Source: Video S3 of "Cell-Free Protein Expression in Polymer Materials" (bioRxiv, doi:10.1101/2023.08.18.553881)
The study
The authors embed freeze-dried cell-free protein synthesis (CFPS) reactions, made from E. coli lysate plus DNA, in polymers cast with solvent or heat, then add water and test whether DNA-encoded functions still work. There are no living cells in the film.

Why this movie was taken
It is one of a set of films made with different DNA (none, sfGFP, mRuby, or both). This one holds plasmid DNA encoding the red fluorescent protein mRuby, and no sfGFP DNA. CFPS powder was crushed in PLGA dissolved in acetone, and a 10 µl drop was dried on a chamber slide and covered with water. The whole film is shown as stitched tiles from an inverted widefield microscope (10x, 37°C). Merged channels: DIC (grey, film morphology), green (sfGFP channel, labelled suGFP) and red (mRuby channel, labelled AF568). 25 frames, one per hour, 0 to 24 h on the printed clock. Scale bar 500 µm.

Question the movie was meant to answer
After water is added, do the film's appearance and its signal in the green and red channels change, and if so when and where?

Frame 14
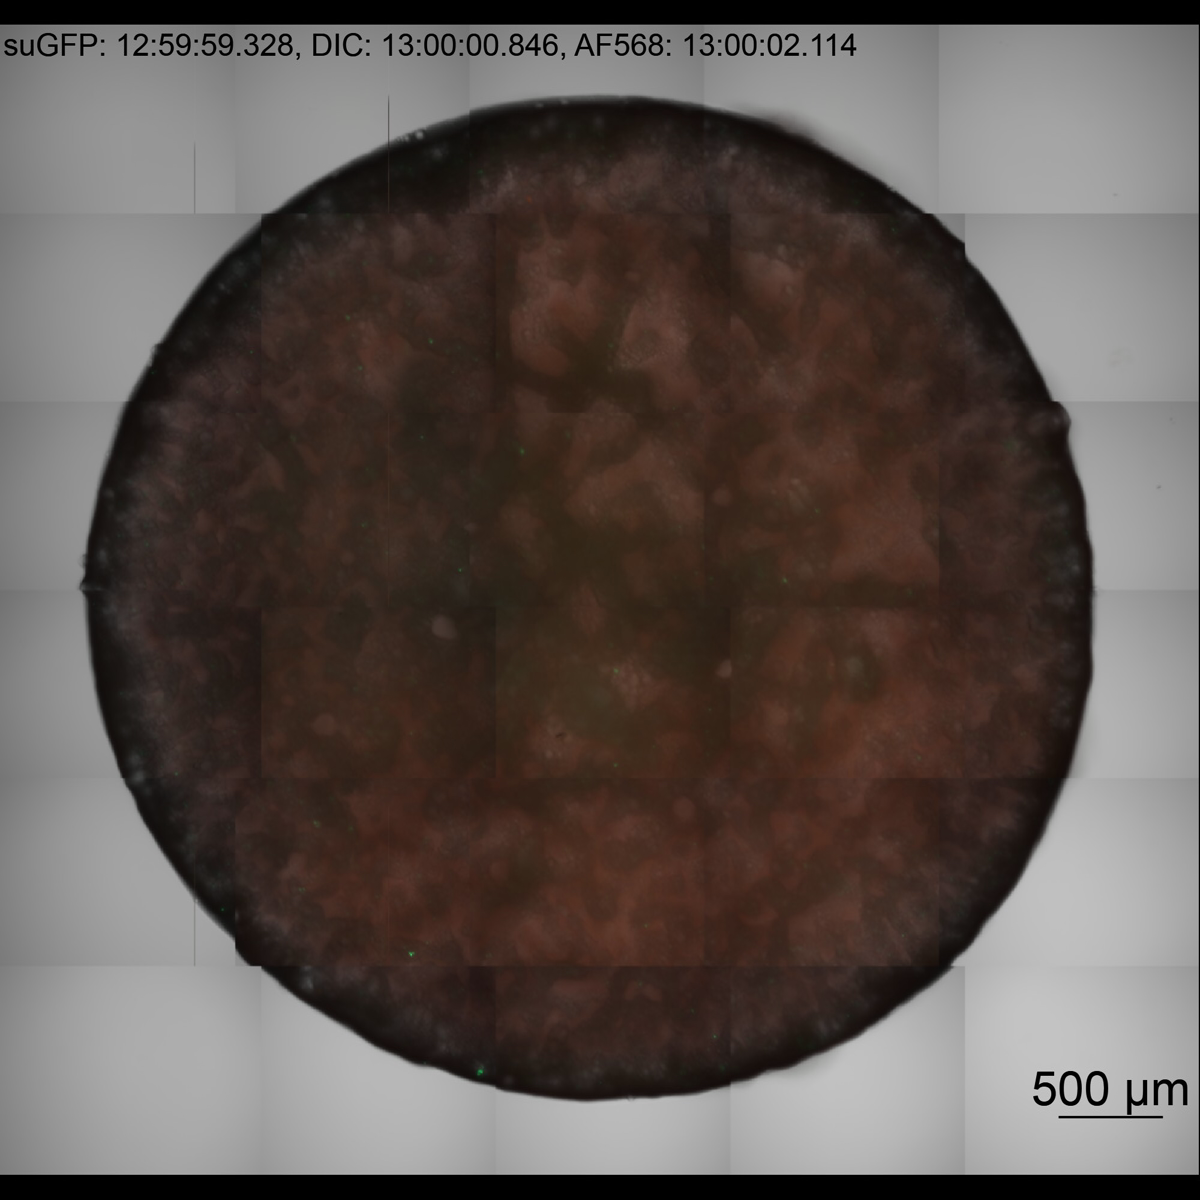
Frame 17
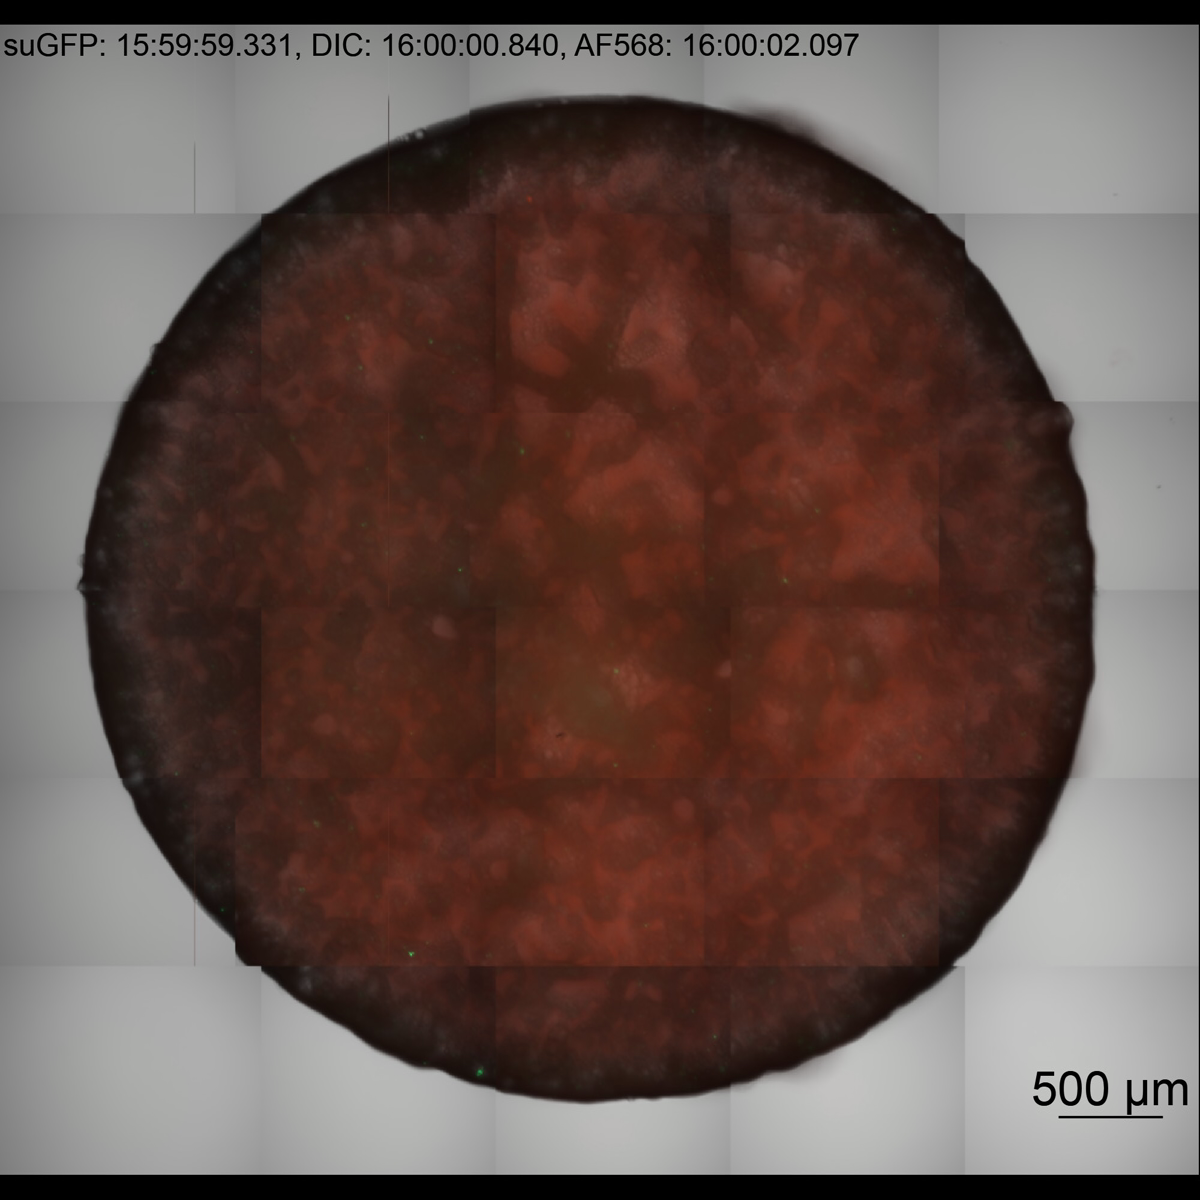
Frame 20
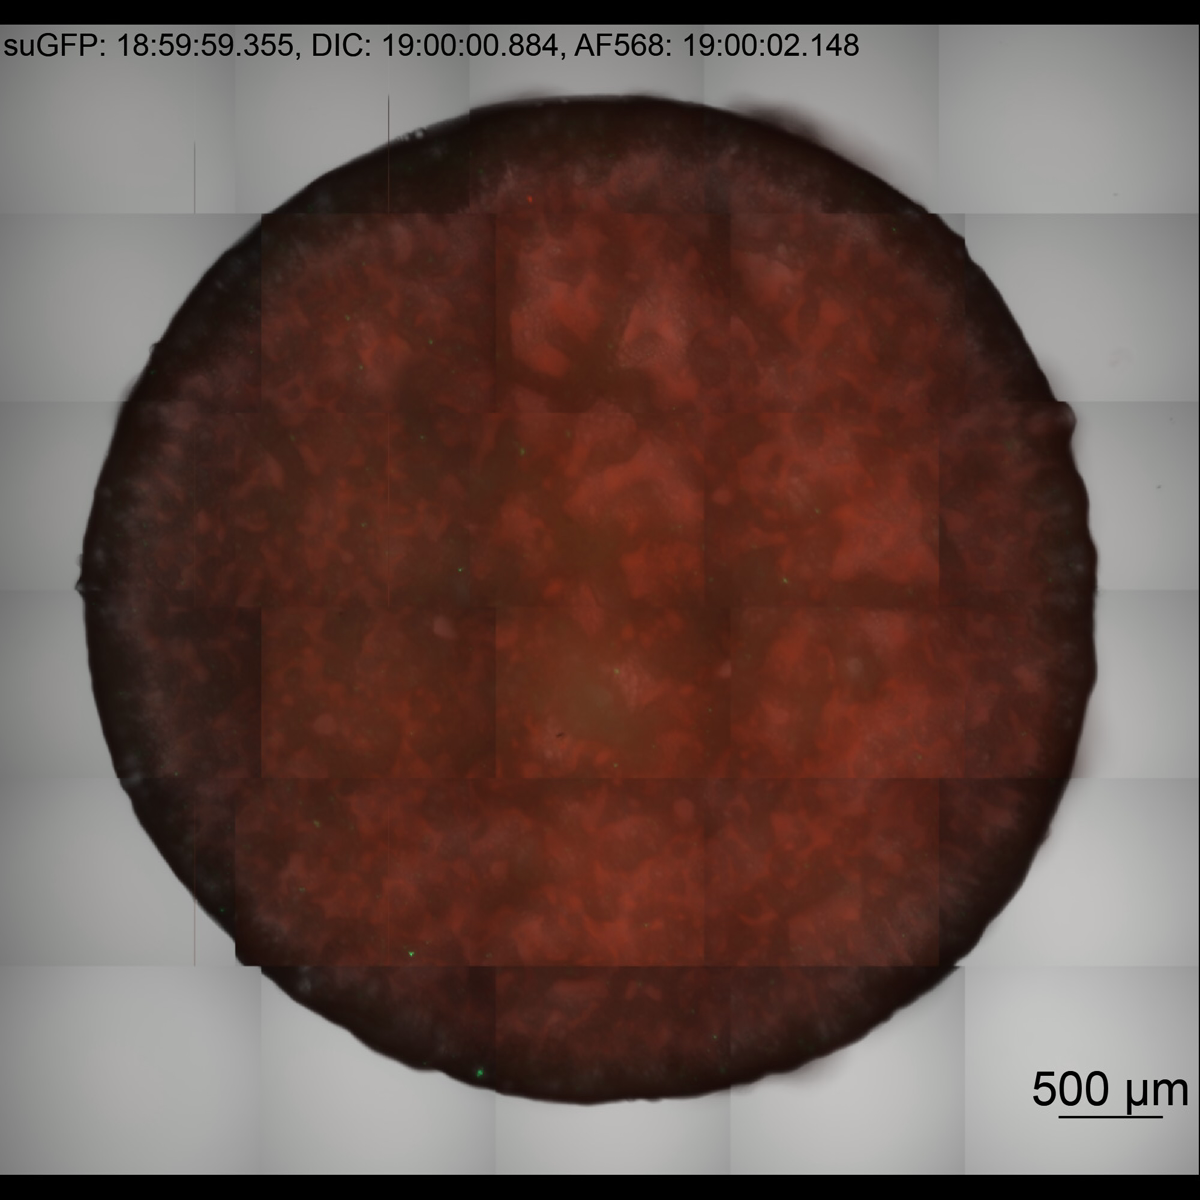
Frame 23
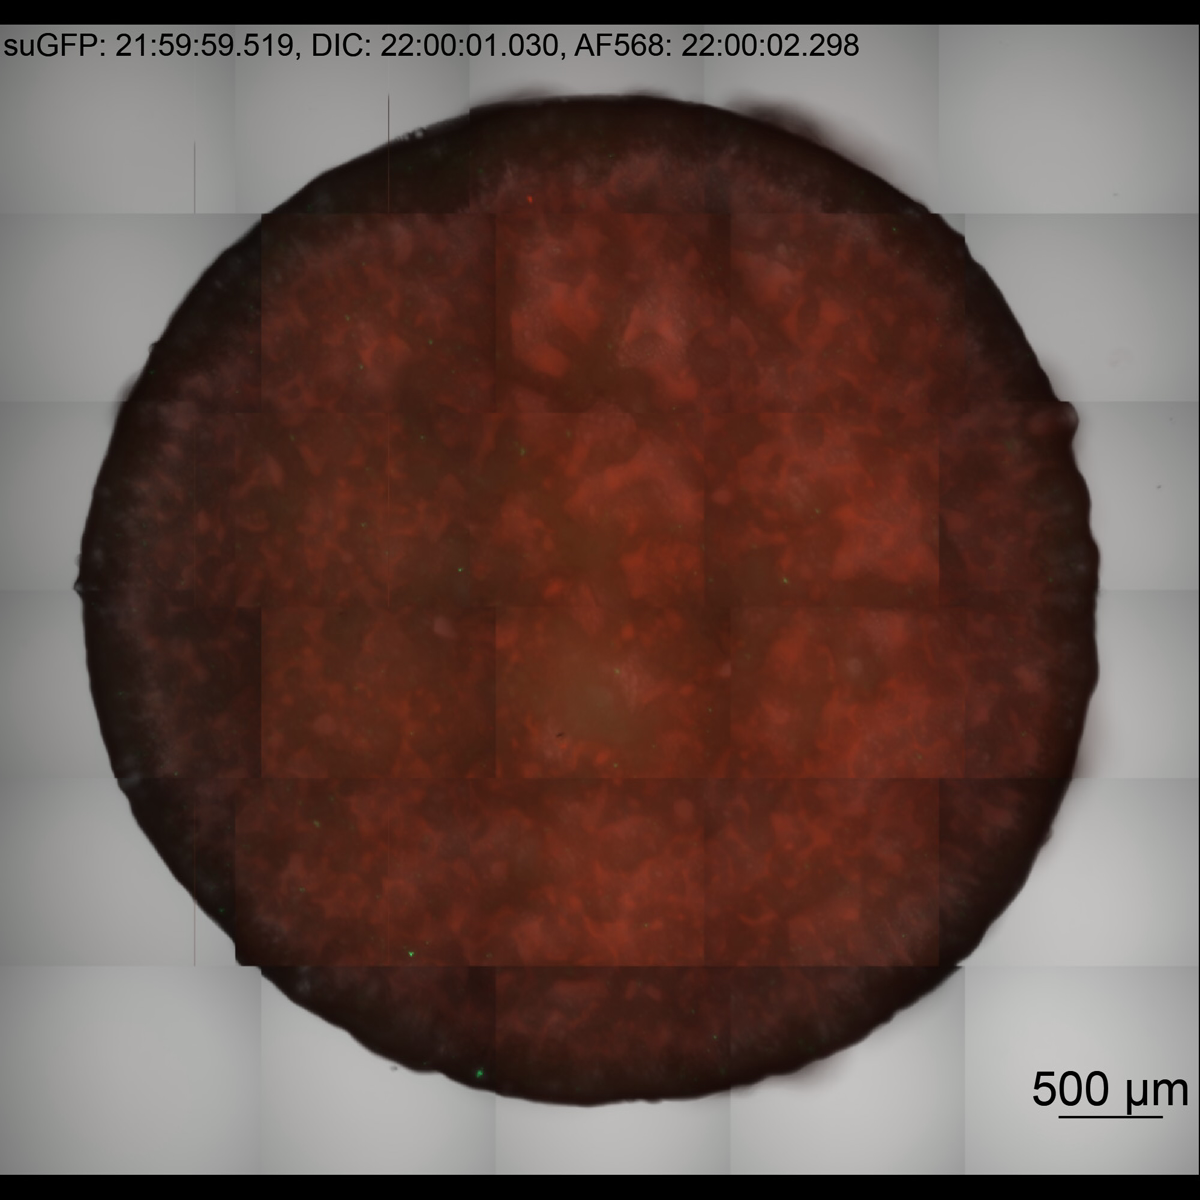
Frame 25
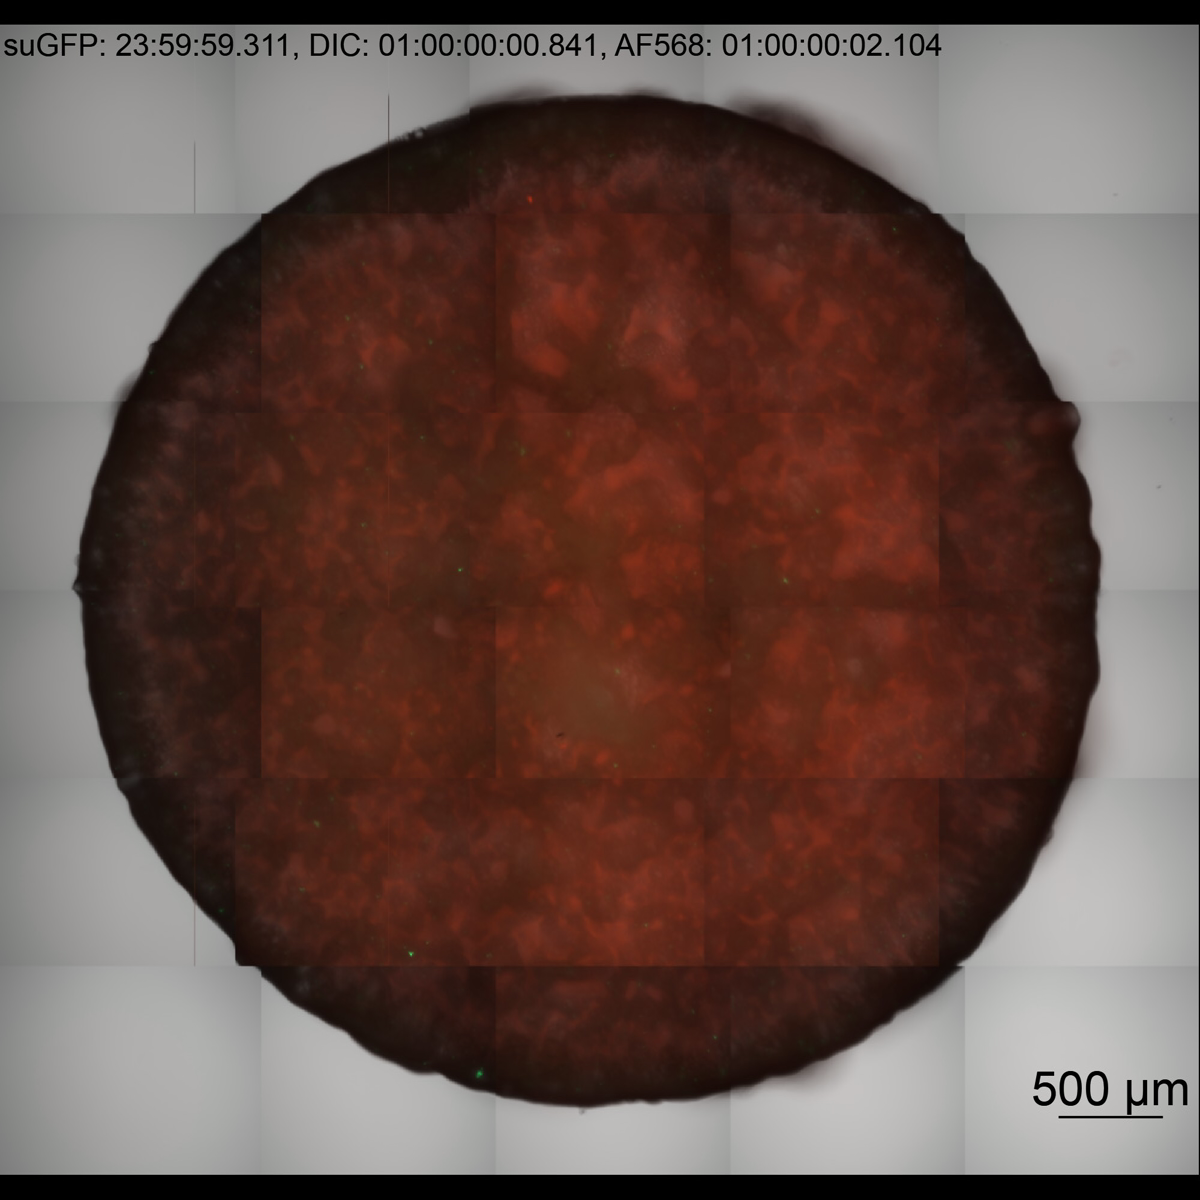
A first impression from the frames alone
The mRuby rise shuts down too fast for slow chromophore maturation alone to explain the 9 h lag. The notes record that each hourly mRuby gain from 16 to 19 h is about two thirds of the one before, in centre and outer lobes alike. That shrinkage corresponds to a half-time near 1.7 h. If a stored pool of immature mRuby were finishing with the 2.8 h half-time quoted in the notes, each gain should be nearly four fifths of the last. Maturation therefore seems at least as fast here as the purified value, which makes a 9 h lag from maturation alone harder to accept. Something upstream (delayed translation, an oxygen or redox block, or a threshold process) probably held mRuby back and then released it. Caveats: the values come from merged, display-scaled channels, and bleaching, loss or rising opacity would shorten the apparent approach to plateau.

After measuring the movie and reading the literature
Red signal's fast levelling-off cannot time mRuby maturation
In one plastic film that makes a red protein after wetting, the red signal levels off with an apparent half-time near 1.6 hours, but an unmeasured signal loss of about 3% per hour would bring this close to the quoted 2.8-hour maturation, so the levelling-off settles little, and the 9-hour delay stays unexplained.

Two tests that would decide this are missing: mRuby loss per exposure, and protein amount over time. Neither was measured, so cause remains untested.

What is seen: in the one mRuby-only film, red is nearly absent until about 9 h, rises fastest at 12-15 h and is flat by about 21 h. Between 16 and 19 h each hourly gain is about two thirds of the previous one in 3 of 3 zones. The apparent half-time is 1.64 h at the centre and 1.50 h as the median of 368 blocks. Saturation and display gamma do not produce this. The two-colour film does not repeat it (0 of 1): its red lobe still rises at 24 h.

The inference is weak in one respect. The gain ratio keeps falling and gains turn negative, as when a loss is subtracted from a large signal, so 1.6 h is not a rate constant. Loss is plausible: 5.5 s exposures at full LED power, a darkening film, and a 3%/h fall of sfGFP in the sister film. Adding back 2-3%/h moves the centre to 2.3-2.65 h. This does not fully restore 2.8 h: at 3%/h only 33% of blocks reach it, after no-DNA drift subtraction about 5%/h is needed, free fits find only 0.6-1.6%/h at the centre, and gate fits prefer 2.0-2.5 h, though 2.8 h is nearly as good at 3%/h. Somewhat faster maturation is therefore open, about 30%; the claim that the slope shows it is not established.

The wider claim, that one-step maturation does not give the lag, has separate support. On the sister film's sfGFP timetable, 2.8 h maturation predicts a centre half-maximum at 6.7 h, two steps 10.3 h; the film shows 13.2 h. This assumes mRuby is made when sfGFP is. Late translation, many-step maturation or an oxygen gate are not separated. Part of the sharp onset is display: Fig 3F rises slowly from about 5 h (by eye), and mRuby lags in microplate wells too.

A green step at 8-10 h in the no-DNA film precedes the usual mRuby onset, but in 280 blocks it does not predict red onset (rho -0.12), so it is only a lead.

The paper plots the sigmoid and attributes slow mRuby to maturation. Red proteins often need two-step models and purified half-times transfer poorly (PMC8938947). What remains new is small: an analysed gain ratio in one film and an open lag. Next: unmerged images with a bleaching control, and a translation inhibitor at 6-9 h.

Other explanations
A. Truly faster maturation (about 1.5-2 h) released by an upstream block, the reader's idea: about 30%. For: zero-loss and 2%/h fits, most blocks below 2.8 h. Against: zero loss is unlikely given the exposures; no plateau in S4. For the lag alone: B. Late or prolonged mRuby translation, about 35%; consistent with the poor fit of the sfGFP timetable, but untested (different film and gene). C. Multi-step maturation alone, about 10%: needs about 14-24 equal steps and a mean delay near 10 h, beyond the two-step models in print. D. Oxygen/redox release, about 20%, see novel case. Mixed or other causes take the rest. E. Display black level sharpens onset: Fig 3F shows a slow rise from about 5 h and roughly 7% of plateau by 8 h (by eye), where the movie shows almost none. Saturation or gamma 0.6-1.5 as cause of the levelling-off: rejected.

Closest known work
Nearest: the source preprint (opened), same curve, attributed to maturation, no rate analysis. PMC8938947 (opened): red FPs in yeast need two-step models and purified half-times can differ greatly in vivo (mKate2 <20 min in vitro, 129 min in vivo); same caution, but living yeast and mRuby2 not in its table. PMC8952768 (opened): mRuby2-derived timer with blue maximum 5.7 h and red half-time 15 h; same scaffold, but a mutant selected as a timer. PMC12267110 (opened): day-long mEos4b maturation and an anaerobic-then-oxygen release assay; different protein, E. coli. PMC13010799 (abstract only): reducing activity of DTT declines in prolonged PURE reactions, with oxygen implicated. Left as new: only the gain-ratio analysis of this film and the mismatch between its lag and one-step maturation under the sfGFP timetable.

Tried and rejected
Saturation (none). Display gamma 0.6-1.5 (1.66-1.93 h). LUT cross-talk 0-0.2 (ratios unchanged). Free-plateau exponential: half-time drifts from 1.64 to 1.23 h as the start moves from 14 to 16 h; with a free loss term 2.56 to 1.62 h, fitted loss only 1.6 to 0.6%/h at the centre, so rate and loss are not separately identified, and the fitted loss is below the sfGFP loss. One-step maturation on the sfGFP timetable (bad fit) and two steps of 2.8 h (better, still too early). Local link of green step to red onset (absent). Later-window block ratios at zero loss undefined because gains became negative. Comparing tile seams with tile centres for bleaching was not done. The mRuby2 paper tried was not available.

